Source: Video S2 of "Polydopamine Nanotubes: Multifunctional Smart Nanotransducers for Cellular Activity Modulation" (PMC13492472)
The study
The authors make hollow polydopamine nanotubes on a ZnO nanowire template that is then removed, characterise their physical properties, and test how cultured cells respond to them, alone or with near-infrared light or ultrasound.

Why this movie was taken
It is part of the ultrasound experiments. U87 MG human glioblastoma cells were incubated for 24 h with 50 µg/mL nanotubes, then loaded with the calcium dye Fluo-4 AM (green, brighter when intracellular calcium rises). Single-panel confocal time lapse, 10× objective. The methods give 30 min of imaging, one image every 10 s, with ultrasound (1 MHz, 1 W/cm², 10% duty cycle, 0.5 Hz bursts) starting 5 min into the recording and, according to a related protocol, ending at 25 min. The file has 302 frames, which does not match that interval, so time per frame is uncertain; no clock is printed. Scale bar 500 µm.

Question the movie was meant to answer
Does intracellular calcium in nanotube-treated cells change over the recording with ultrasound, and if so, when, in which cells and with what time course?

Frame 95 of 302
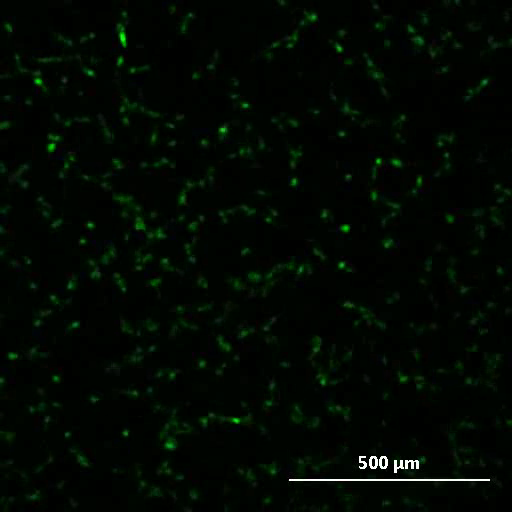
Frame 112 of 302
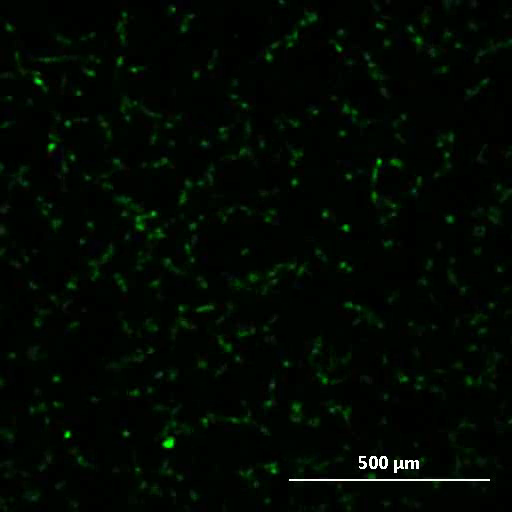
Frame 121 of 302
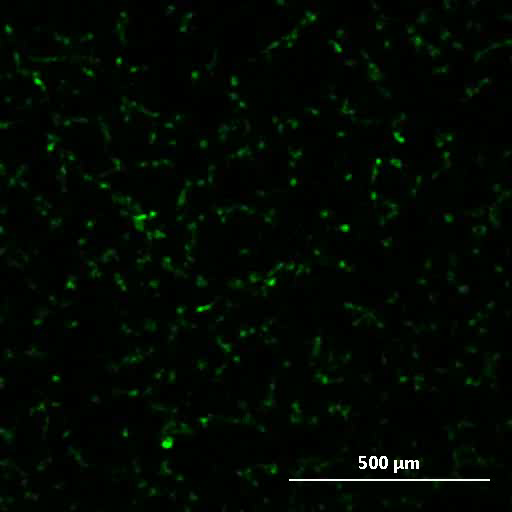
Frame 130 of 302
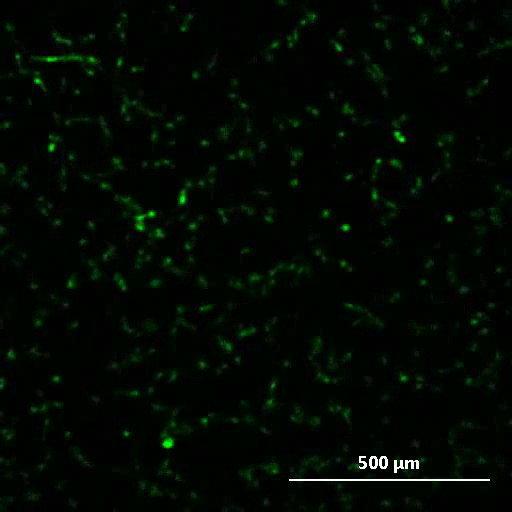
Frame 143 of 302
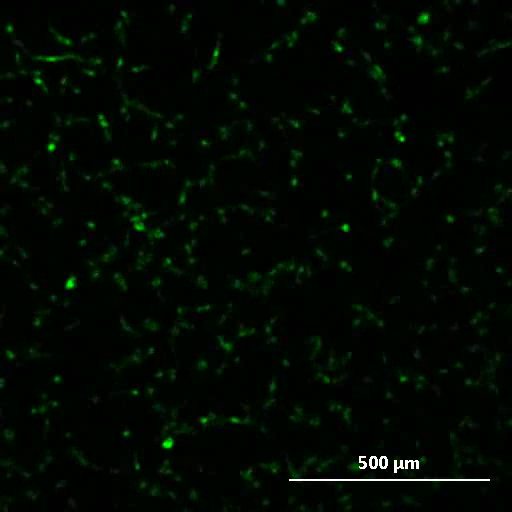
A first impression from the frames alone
Firing rises and falls as a slow, unsynchronised hump that matches neither candidate ultrasound start nor stop. The notes count about 0.12 sharp rises per frame before frame 75, 0.47 between 75 and 200, and 0.21 afterwards. The frames show different cells bright at each time, with no common onset. Direct channel gating by ultrasound or piezoelectric charge would predict rises soon after onset and quick recovery at the stop. A delayed hump suggests an intermediate that accumulates and then adapts, such as store loading, IP3 or ATP tone, oxidative stress, heating, or a slow response of nanotube-loaded cells to being moved to the stage. That mechanism is inference. The uncertain frame interval prevents alignment with the stimulus.

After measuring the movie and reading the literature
Scattered calcium spikes wax and wane with nanotubes
In one movie of nanotube-treated tumour cells, scattered calcium spikes became about three times more frequent and then partly faded, but whether nanotubes or ultrasound caused this is untested, and the fading was no different in the one movie without nanotubes.

First, what is missing. No movie shows nanotubes without ultrasound, no trigger or clock is printed, and there is one field per condition. Cause and mechanism are untested.

What is seen is real. In the one nanotube movie, single glioblastoma cells flash at scattered places and times: 160 spike starts at 114 sites. They run at 0.25 per frame before frame 75, 0.80 between 75 and 200, and 0.45 afterwards. The rise and the fall hold at four of four thresholds, at 1.5-3.2-fold and 1.3-1.8-fold. Injected spikes were recovered evenly enough that the detector does not make the hump, and most sampled events are visible flashes. Starts are mostly unsynchronised, with possible slight local clustering. The hump concerns spike starts; the share of cells bright at one moment changes little, and a cruder fixed-pixel count shows a weaker fall.

The ultrasound-only movie has far fewer events, 27, despite good detection. But few events also mean little power. Compared directly, the rise is larger with nanotubes at two of four thresholds, and the fall does not differ at any. The fading is therefore not shown to be a nanotube effect.

The mismatch with the stimulus is not established. If the file spans 30 minutes, ultrasound covers frames 50-252. Spiking then peaks in the middle of that window, which favours a hump over a flat step. Yet with the absolute threshold the resampled rise (34-117) and fall (185-277) include both edges; with the relative threshold they fall inside. The clock could not be recovered.

Cells that do not spike also brighten by about 8-11% and later dim, in both movies. Temperature, optics or focus could do this, so I do not call it calcium. It is a reason not to read the spike envelope as a slow nanotube-specific intermediate. A weak depolarisation making cells fire at different times would do as well.

The paper already reports nanotube-dependent transient spikes and 'on/off' oscillations, abolished by cadmium or calcium removal. Figure 6 could not be opened and may show the time course. The nearest opened study, with chitosan particles in glioblastoma, reports transients over a gradual rise. What is left as new is a counted rise and partial fall in one movie.

Decisive next: nanotubes with sham ultrasound, and shifted, recorded onsets.

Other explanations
(1) A slow common change in temperature, medium, optics or ultrasound exposure shapes the envelope, with this field simply more excitable (about 30%). For: background-subtracted non-spiking cells brighten then dim in both movies (107 of 150 and 92 of 119 brighten, medians +8% and +11%; 106 of 150 and 112 of 119 later dim; counts from the fractions); median traces correlate 0.92, 0.87 detrended, though two smooth humps correlate easily; the fall in spikes is not different between movies. Against: a shift of this size cannot itself cross a 25-grey-level threshold. Focus not excluded: cell width shifts 0.38 to 0.34 in the main movie, little in the other. 
(2) Spontaneous run-up in nanotube-treated or simply more active cells, ultrasound irrelevant (about 15%): untested, no sham movie. 
(3) Codec, drift, bleaching or detector bias as whole cause (<5%): blockiness, skipped blocks and scale-bar text do not follow the hump; injections recovered evenly. 
(4) Prompt, population-wide channel gating (<5%): no common onset. Stochastic voltage-gated firing after a weak depolarisation is not excluded, so an accumulating intermediate (stores, ATP, oxidative stress, heat) is not required; none was tested.

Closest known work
Nearest: PMC12798788 (opened), patient-derived glioblastoma cells with ultrasound plus piezoelectric chitosan particles: multiple calcium transients per trace and a gradual rise, clearest after >40 min of a 1 h stimulus. Same: particle-dependent, slow glioma response. Differs: keeps rising rather than falling, different particle, no spike-start rate. Left as new: only a counted rise and partial fall of spike starts in one nanotube movie. 
PMC11934905 (opened): neural stem cells, same ultrasound settings, increasing average with particles; differs in cell type and averaged trace. PMC7290496 (opened): ultrasound-evoked fast and slow calcium oscillations in beta cells via ATP and purinergic receptors, sometimes delayed; no particles, 45 MHz, not glioma. PMC7738866 (opened): rat glioma and other tumour cells, calcium influx throughout high-pressure pulsed ultrasound; prompt and far stronger. PMC7804118 (opened): streaming shear and Piezo1. PMC5908835 (opened): piezoelectric particles in breast cancer cells; no matching time course in the passages returned.

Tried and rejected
Fixed-pixel event counts gave a rise but a flatter decline (19, 24, 35, 39, 35, 46, 37, 37, 36, 34, 29, 31 per 25 frames); they are confounded by cell movement, but they count against a strong fall. Frame interval from repeated frames: only the 12-frame codec period appears. The whole-frame jump near frame 72 in both movies coincides with a keyframe and was not used as onset. Break in the quiet-cell traces is imprecise: in the main movie 43-63 or 27-100 depending on the fitted stretch, and 141-275 for the decline. My first report presented the spike hump as absent in the control; the direct comparison does not support that for the fall and supports it for the rise at only 2 of 4 thresholds. One detection run returned nothing, rerun as a check.

